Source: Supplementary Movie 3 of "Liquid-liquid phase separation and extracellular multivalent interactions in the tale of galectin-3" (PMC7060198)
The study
Galectin-3 is a sugar-binding protein with a folded carbohydrate-recognition domain and a long disordered N-terminal tail. The authors use purified protein, microscopy, NMR and turbidity assays to ask how a protein that is a monomer in solution can link other molecules together, and what the tail contributes.

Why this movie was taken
It follows full-length, wild-type galectin-3 while the temperature is changed. There are no cells: the sample is purified protein at 500 µM with 800 mM NaCl, on a temperature-controlled microscope stage. The stated temperature sequence is 30–15–30 °C. It is a single greyscale panel of transmitted light, with no fluorescent label, so contrast comes only from differences in how the sample refracts light; objects out of focus can appear as blurred rings. The paper's micrographs were taken with a 40x objective. No clock, temperature or scale bar is visible in the two frames checked, so the frame interval and the temperature at each frame are unknown, and it is unsure whether the file covers the whole sequence.

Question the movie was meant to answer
Does the appearance of the protein solution depend on temperature, and if so, how?

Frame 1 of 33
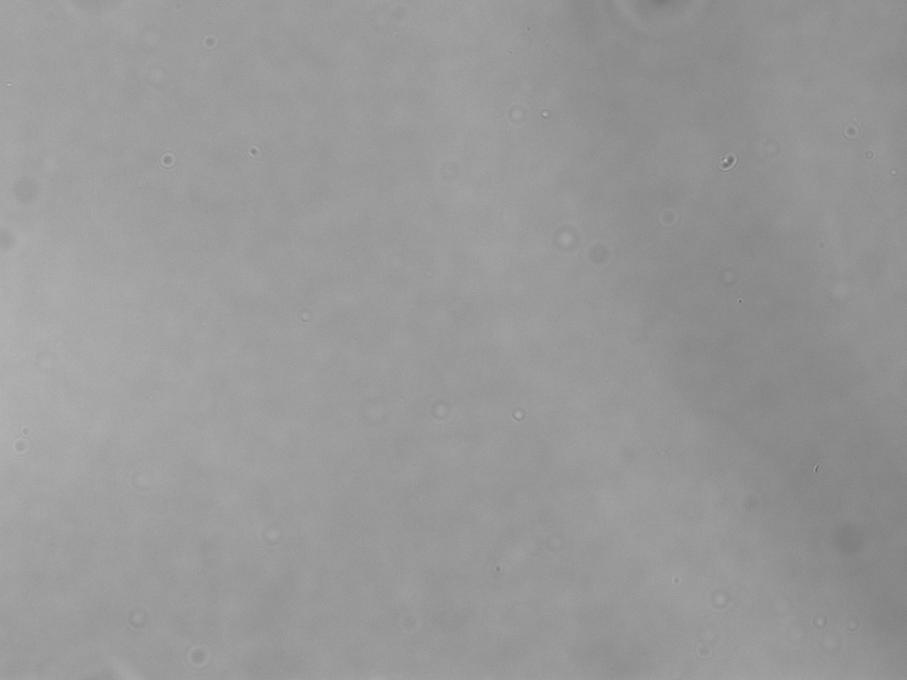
Galectin-3 at 500 µM is still mostly one clear solution here: the field is nearly even in transmitted light, so the protein has not gathered into many dense bodies large enough to refract light differently from their surroundings. Each molecule has a folded carbohydrate-recognition domain, which grips β-galactosides on glycoproteins and glycolipids, and a disordered tail rich in proline, glycine and aromatic residues. Outside cells, galectin-3 crosslinks glycans although it has only one sugar-binding site per monomer, so the molecules must associate somehow, and the tail is the main suspect.

No glycan is listed in this sample, so any assembly would have to come from contacts between the proteins themselves. The high salt screens charge repulsion and probably favours hydrophobic contacts, including those of the tail's aromatic residues. Temperature then tests the balance: if cooling drives demixing, enthalpically favourable contacts are winning over mixing entropy; if warming does, the hydrophobic effect, with its release of water, probably dominates. The isolated tail behaves the second way: the companion movie's legend says it condenses at 35 °C and dissolves at 15 °C, and a charge-depleted tail shows the same lower-critical-temperature behaviour (PMC11538691). This clear state may therefore be a cool one.

The few scattered specks and rings, many of them out of focus, could be dust, small aggregates or a few early droplets; one frame cannot tell. The stated sequence starts at 30 °C, but no readout shows whether the file does.

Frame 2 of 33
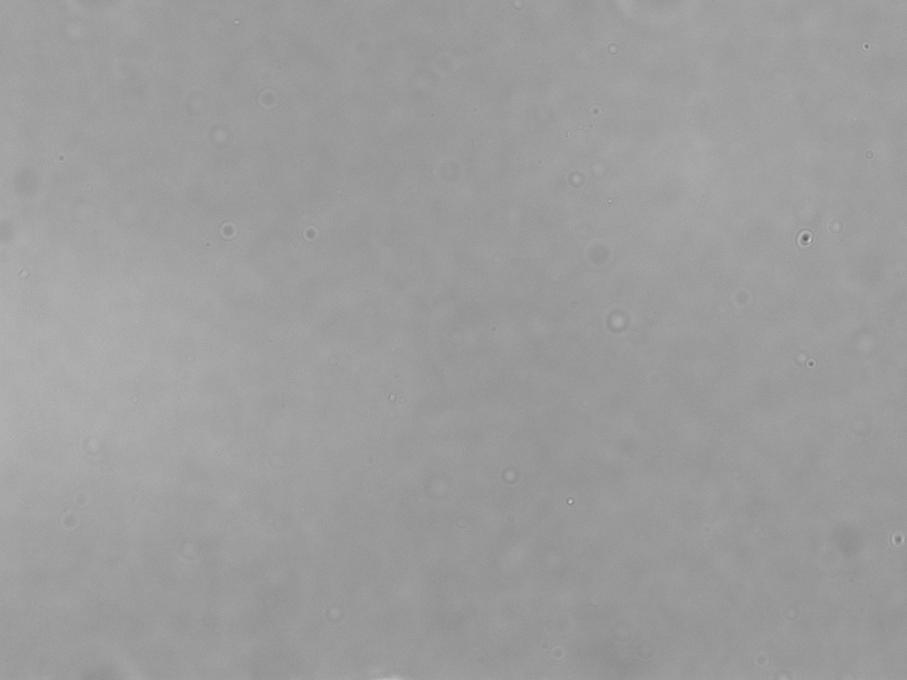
Galectin-3 stays in one clear phase over this interval: no crop of new dense bodies appears and the solution does not turn cloudy, so protein–protein contacts are still too weak, at whatever temperature this is, to drive visible demixing.

The particles already present have moved together in one direction, by similar but not identical distances. They are therefore mostly the same suspended objects carried along, probably by slow flow in the liquid, perhaps convection from the changing stage temperature, although a stage shift is possible. A few faint blurs and one small ring stayed put, so, refining my first note, those are probably marks in the optics or on the chamber rather than protein.

The largest particle went from elongated and two-lobed to nearly round. It could be an irregular aggregate tumbling or changing focus, or two droplets rounding up after contact; two frames cannot decide. The lighter background on one side is probably an illumination or out-of-focus effect, not a change in protein assembly.

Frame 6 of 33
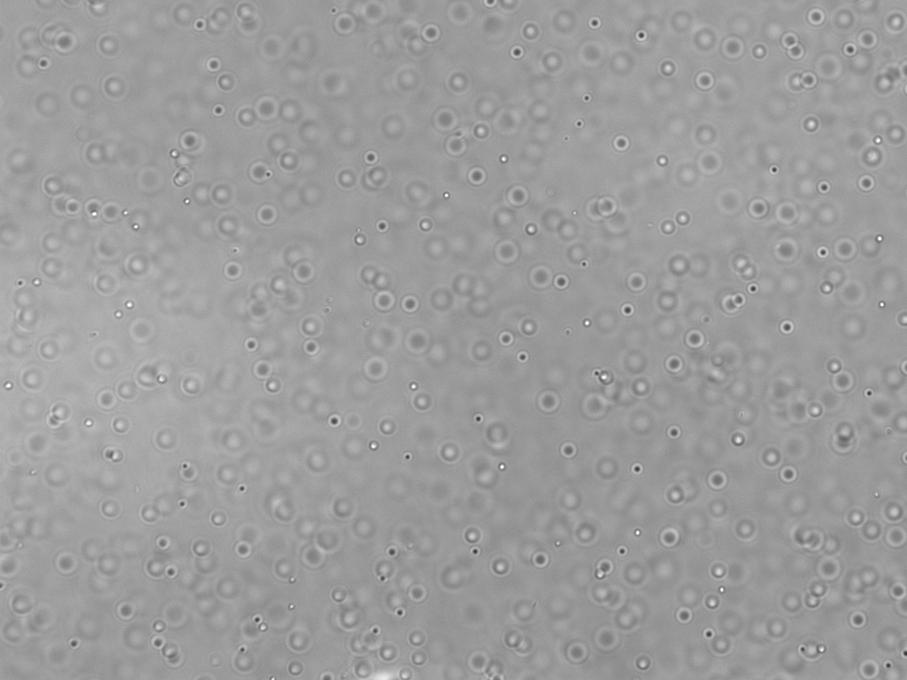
Galectin-3 is now demixing: its molecules are gathering into many separate dense bodies throughout the liquid. A few extra faint bodies appear at frame 3, when the solution still looks almost clear; at frame 4 they are spread across the field, by frame 5 they are far more numerous, and by frame 6 they have gained contrast while more become visible. Bodies at many focal depths show that they form within the solution, not only on the glass. This abrupt, widespread onset suggests the protein crossed its solubility limit and nucleated at many sites, with dissolved molecules then feeding growth.

A temperature step is the likely trigger, but no readout gives its direction. The isolated tail condenses on warming, so warming toward 30 °C is the better guess, with the hydrophobic effect driving assembly. If instead the file began at 30 °C, this is the cooling step and enthalpically favourable contacts are winning. Either way the movie alone cannot identify the contacts.

The round outlines favour liquid droplets over irregular aggregates, but blur also rounds small objects, and I see no clear fusion. The large particle present from the start is elongated again at frame 3, so it was probably an irregular aggregate tumbling, not two droplets rounding up. Ring width partly reflects defocus, so it does not measure droplet size. Dissolution on reversing the temperature would test reversibility.

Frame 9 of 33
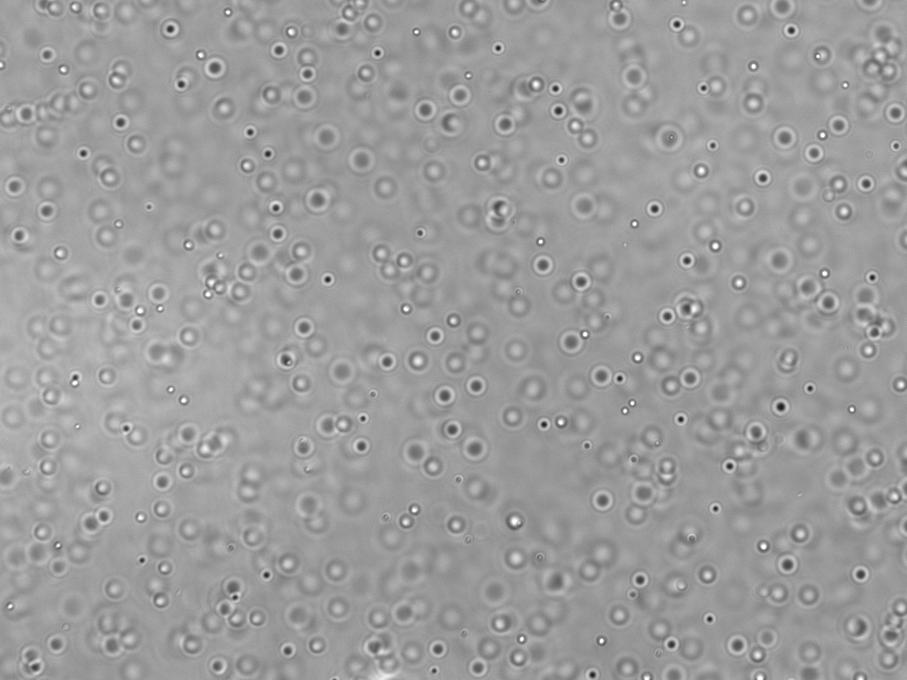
Galectin-3 has moved from a burst of nucleation to a phase dominated by growth. Bodies stay spread throughout the liquid at roughly similar density, but their cores and rings gain contrast steadily from frame 6 to frame 9. Each body is therefore probably taking up more protein from the still-supersaturated solution, so it bends light more strongly. Defocus still prevents a true size measurement, and a few new bodies could be missed among those drifting in and out.

Most trackable bodies move the same way, at slightly different speeds, while a bright mark at the field edge stays fixed. That favours liquid flow over a stage shift here, and shows that these bodies are suspended, not stuck to the glass.

Outlines remain round and no branched network forms, as expected for liquid droplets. Several bodies overlap or sit side by side, but they may lie at different depths, and I cannot follow any pair into one larger droplet. Coalescence remains possible but unproven.

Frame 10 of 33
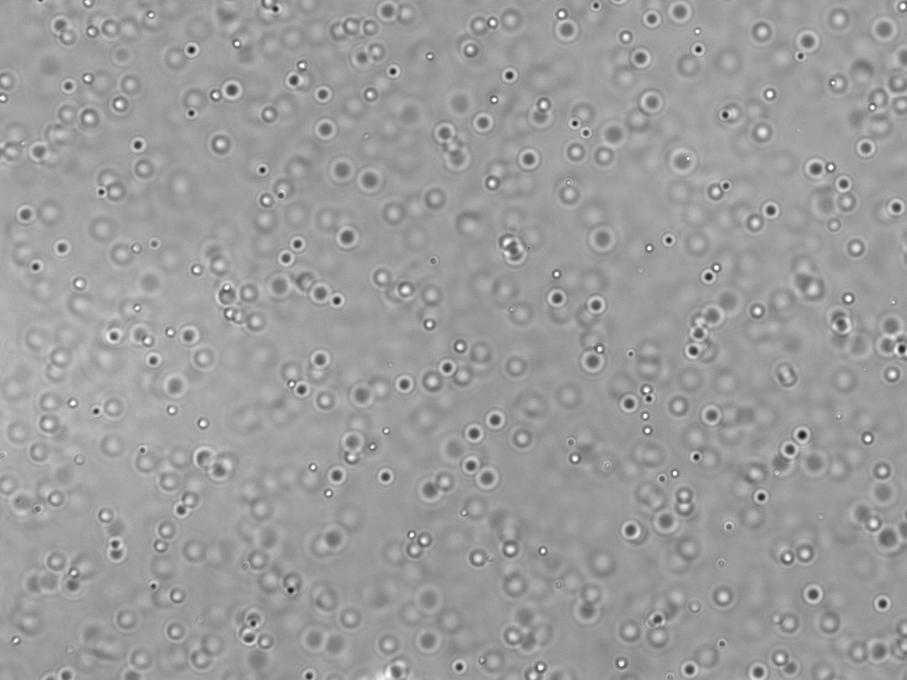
Galectin-3 remains demixed, and assembly has slowed: the dense bodies stay about as numerous and contrasty as in frame 9, with no obvious new crop and no fading. Nucleation has probably largely ended because droplet formation has drawn the surrounding solution down toward its saturation concentration. Any further growth is too small to separate from focus changes, and nothing yet suggests that the protein is redissolving.

The main change is transport. Most bodies move in the same general direction, but some blurred ones move less sideways than sharper neighbours, as expected if liquid at different depths flows at different speeds. This brings bodies into new alignments, so many apparent contacts are only overlaps in projection.

One close pair travels together and keeps two separate lobes, and a larger cluster also stays multi-lobed. If those bodies truly touch, fusion is slow on this timescale; if they lie at different depths, they say nothing about fluidity. Liquid behaviour therefore still rests mainly on the round outlines.

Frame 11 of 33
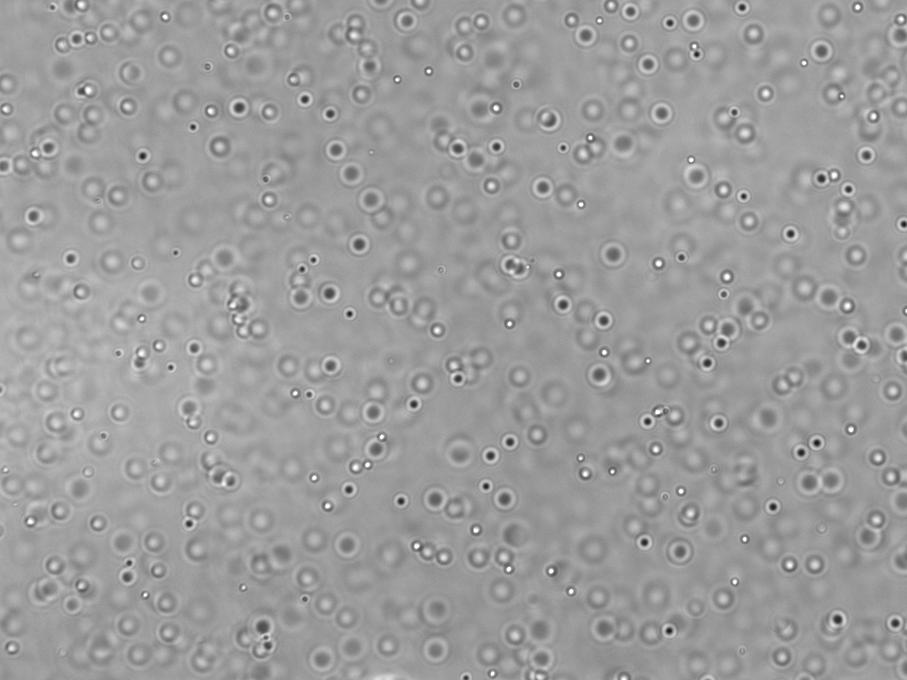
Galectin-3 stays in its demixed state, close to a plateau: the dense bodies are about as numerous and contrasty as in frame 10, with no general fading. Dissolved protein is therefore probably near saturation, so exchange between droplets and solution brings little net growth or loss.

This interval is more informative about contact. Bodies are still carried the same general way at unequal speeds, and some apparent partners come apart: one blurred two-lobed object now looks like two separate rings, and a nearby close pair has widened its gap. Those bodies were probably at different depths, in liquid layers moving at different speeds, or only loosely touching. Overlaps like these are thus poor evidence for slow fusion.

The larger mid-field cluster remains multi-lobed, although its lobes are rearranged, so it could be tumbling droplets that adhere without merging, or just passing neighbours. I still see no clear coalescence, so fluidity remains unproven.

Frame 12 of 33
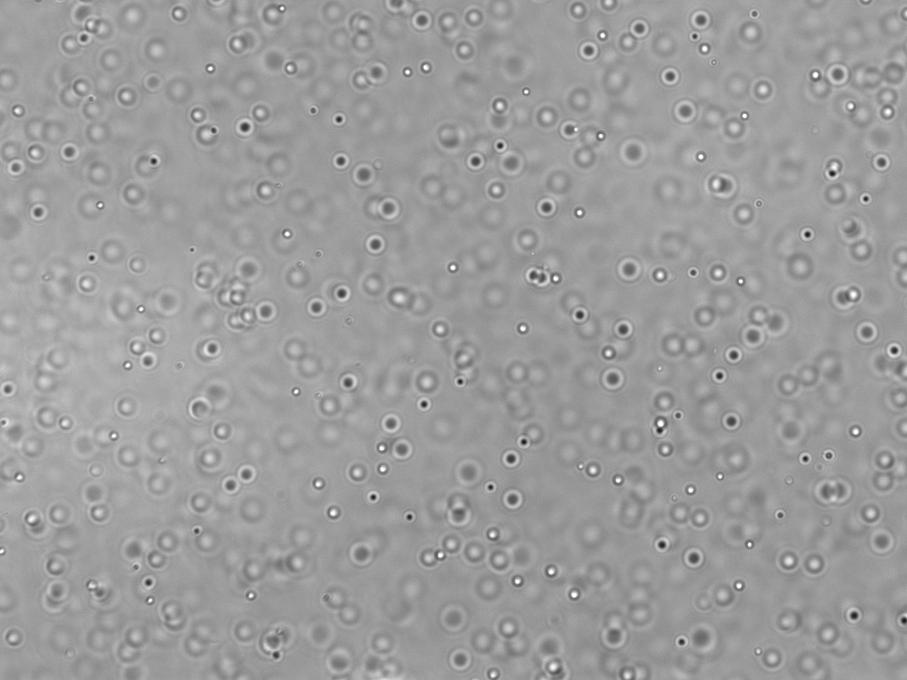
Galectin-3 has passed its peak of demixing and is probably starting to redissolve. Droplets are still numerous throughout the liquid, but the field's droplet contrast drops by about a tenth from frame 11, and fewer faint droplets can be detected. The loss affects bright-cored and dark-cored droplets alike, and sharp as well as blurred ones, so movement in depth alone is an unlikely cause. It suggests that protein has begun to leave the droplets for the surrounding solution, although one interval cannot show that the trend will last.

Transport is now easier to interpret. Most dark-cored droplets travel farther than bright-cored ones, some of which barely move. Because core contrast can reverse across focus, these groups probably lie on opposite sides of the focal plane, in liquid flowing at different speeds.

That shear also creates false encounters: two neighbouring large droplets now overlap because one moved faster, yet each keeps its own core, so this is more likely passing than fusion. The mid-field cluster remains multi-lobed as it is carried along, which leaves adhesion without rapid merging possible. I still see no clear coalescence.

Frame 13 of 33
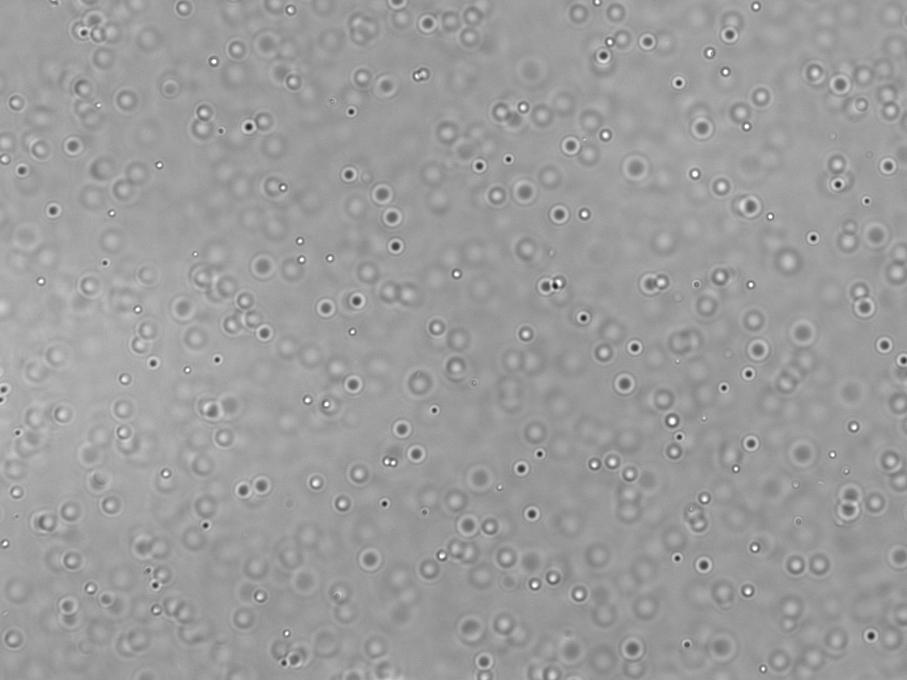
Galectin-3 is redissolving: the fading that began at frame 12 deepens, with droplet contrast now about a quarter below its level at frames 10–11 and clearly fewer faint droplets detectable. Bright-cored and dark-cored droplets weaken together, sharp and blurred alike, so protein is probably leaving the dense phase across the whole depth seen. The solution has therefore probably become undersaturated, as expected if the stage temperature has turned round, although most larger droplets are still present.

Contacts remain ambiguous. Toward one edge, the two large droplets that came to overlap in frame 12 lay side by side there; a matching doublet, carried along with the flow, now lies nearly at right angles and still shows two cores. An attached pair turned by shear would look like this, but these two were farther apart at frame 11 and closed the gap by unequal drift, so two droplets sliding past each other at different depths is at least as likely.

A bright-cored and a dark-cored droplet that appeared to touch have separated, the dark one probably travelling farther, so that encounter was probably only overlap. The mid-field cluster is also rearranged and shows fewer distinct lobes, but separation, altered overlap or fusion could explain this.

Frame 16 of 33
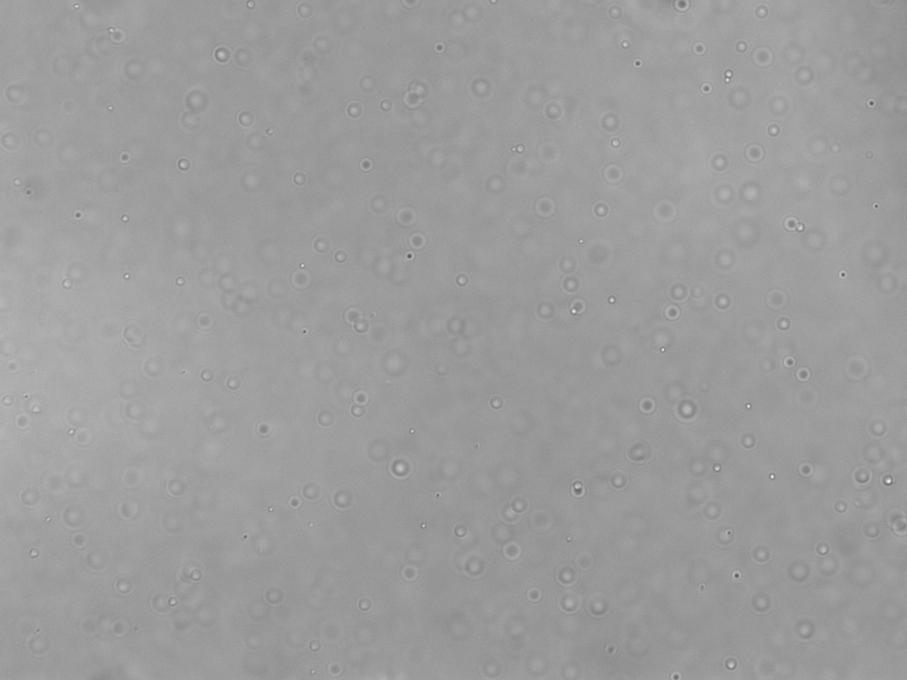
Galectin-3 keeps redissolving and the loss is now obvious: its molecules are leaving the dense phase and returning to the surrounding solution. Droplets already weaker at frame 13 lose more contrast at each step through frames 14 and 15, and by frame 16 many are gone and most survivors are faint. Bright-cored and dark-cored droplets fade together across the field, so a focus shift or settling is unlikely. Some large droplets can be followed as they drift, fading individually without merging or breaking up; defocus hides whether they shrink, become less dense, or both.

The edge doublet and the mid-field cluster probably come apart at frame 14, when matching droplets lie clearly separated. Their earlier contact is therefore better explained by overlap at different depths, or loose contact, than by lasting adhesion.

The solution has probably become undersaturated. If assembly is driven by the hydrophobic effect, as in the isolated tail, this is the cooling step toward 15 °C; if cohesive enthalpy drives it, this is rewarming. No readout decides between them.

This loss shows that most assembly is reversible, arguing against irreversible aggregation and strengthening the droplet interpretation, though it does not prove fluidity. Dissolution is still incomplete.

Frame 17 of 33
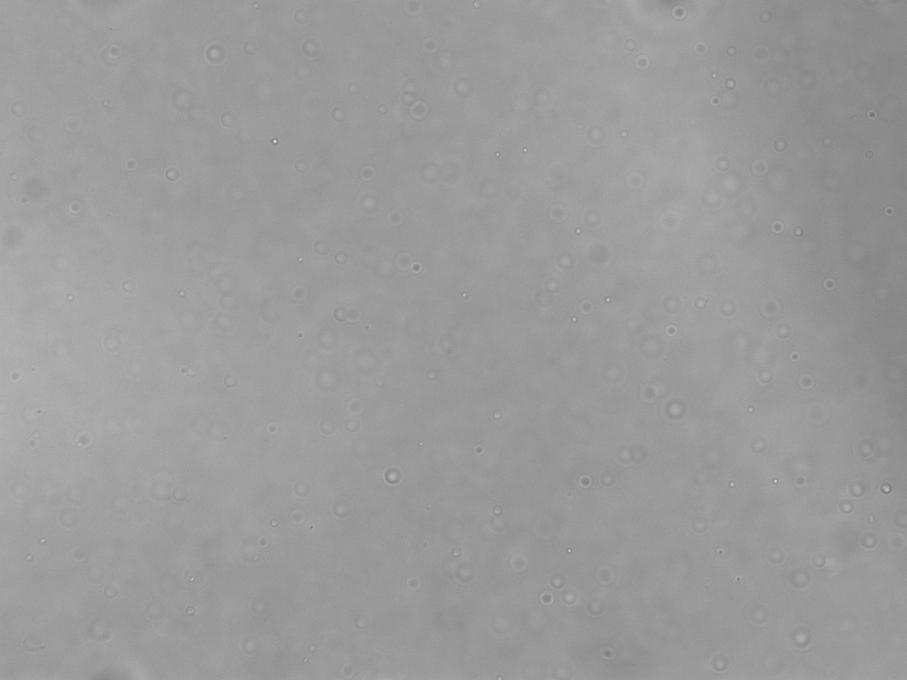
Galectin-3 keeps leaving the dense phase: droplets are fewer and paler than in frame 16, and many survivors are now faint rings. The loss affects bright-cored and dark-cored droplets alike and extends across the field, including areas outside the newly shaded edge, so uneven illumination does not explain it. The solution is probably still undersaturated, with protein diffusing out of each droplet.

Dissolution is uneven. Some broad droplets keep clear cores while many neighbours have nearly vanished. Larger droplets should last longer because they hold more protein per unit surface, but defocus prevents a size comparison here. A few compact, sharp specks also remain; these could be shrinking droplets or the non-dissolving particles present at the start.

One apparent doublet, a dark-cored and a bright-cored droplet, has separated because the dark one drifted farther, so it was probably only overlap or loose contact. I see no clear fusion accompanying the loss.

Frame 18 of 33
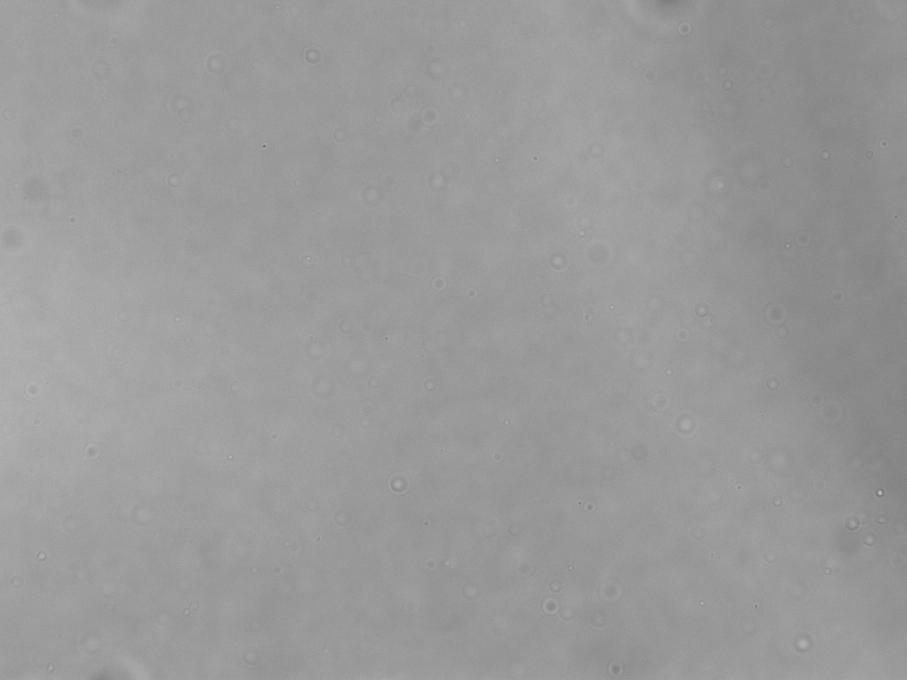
Galectin-3 keeps returning to the dilute phase, and the dense phase is close to gone across most of the field: many of the faint rings in frame 17 have vanished, and most remaining droplets are paler. The surrounding solution therefore still seems undersaturated. The fixed blurred marks at the field edges keep their contrast, so a general loss of image contrast does not explain the fading.

Compact specks now help separate protein from debris. Several that can be matched after a small drift are much weaker than before, which suggests that many were small or shrinking droplets. A few stay sharp and could be the non-dissolving particles seen at the start.

Several broad, ringed droplets persist and can be followed, some still with clear cores. This fits slower loss from droplets holding more protein, although defocus still hides their true size. They fade singly, without visible fusion.

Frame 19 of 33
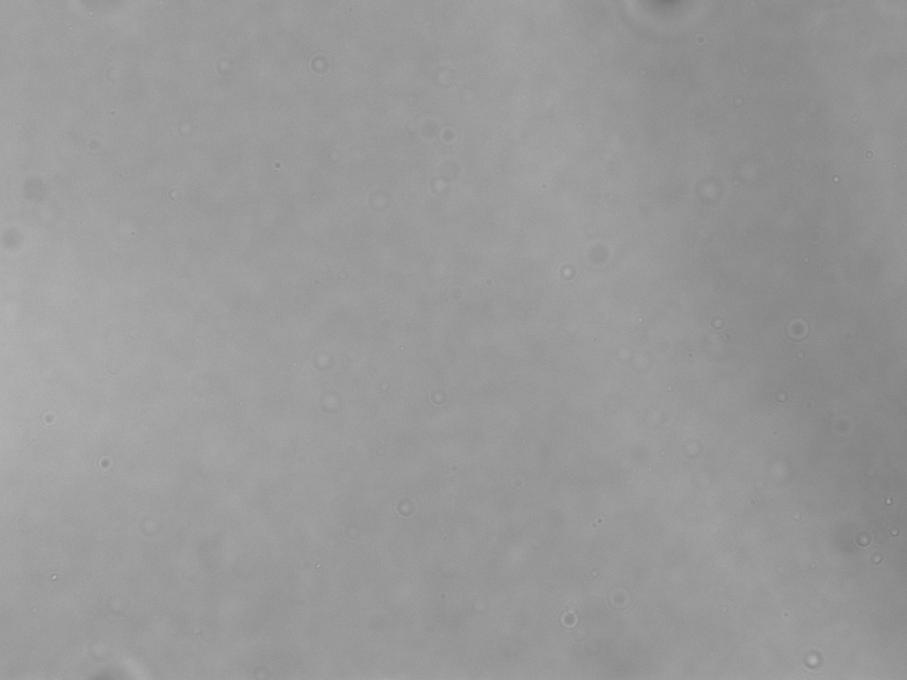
Galectin-3 has now returned almost entirely to the dilute phase: most of the small rings and specks still visible in frame 18 have vanished, and only a sparse set of bodies remains. The solution therefore probably stays undersaturated, with protein continuing to diffuse out of the remaining droplets.

Survivors can be followed along the same drift, and many are paler. One broad ringed droplet on the shaded side keeps its contrast, or even looks crisper, which is more likely movement in depth than regrowth, given the loss around it. A compact dark speck has become a faint ring as it drifted, so it too probably left focus.

One broad, dark-cored ring has neither moved nor faded while its neighbours did both. It could be a droplet held at the glass, but a fixed optical mark is as likely, so not every broad ring I counted as a long-lived droplet need be protein.

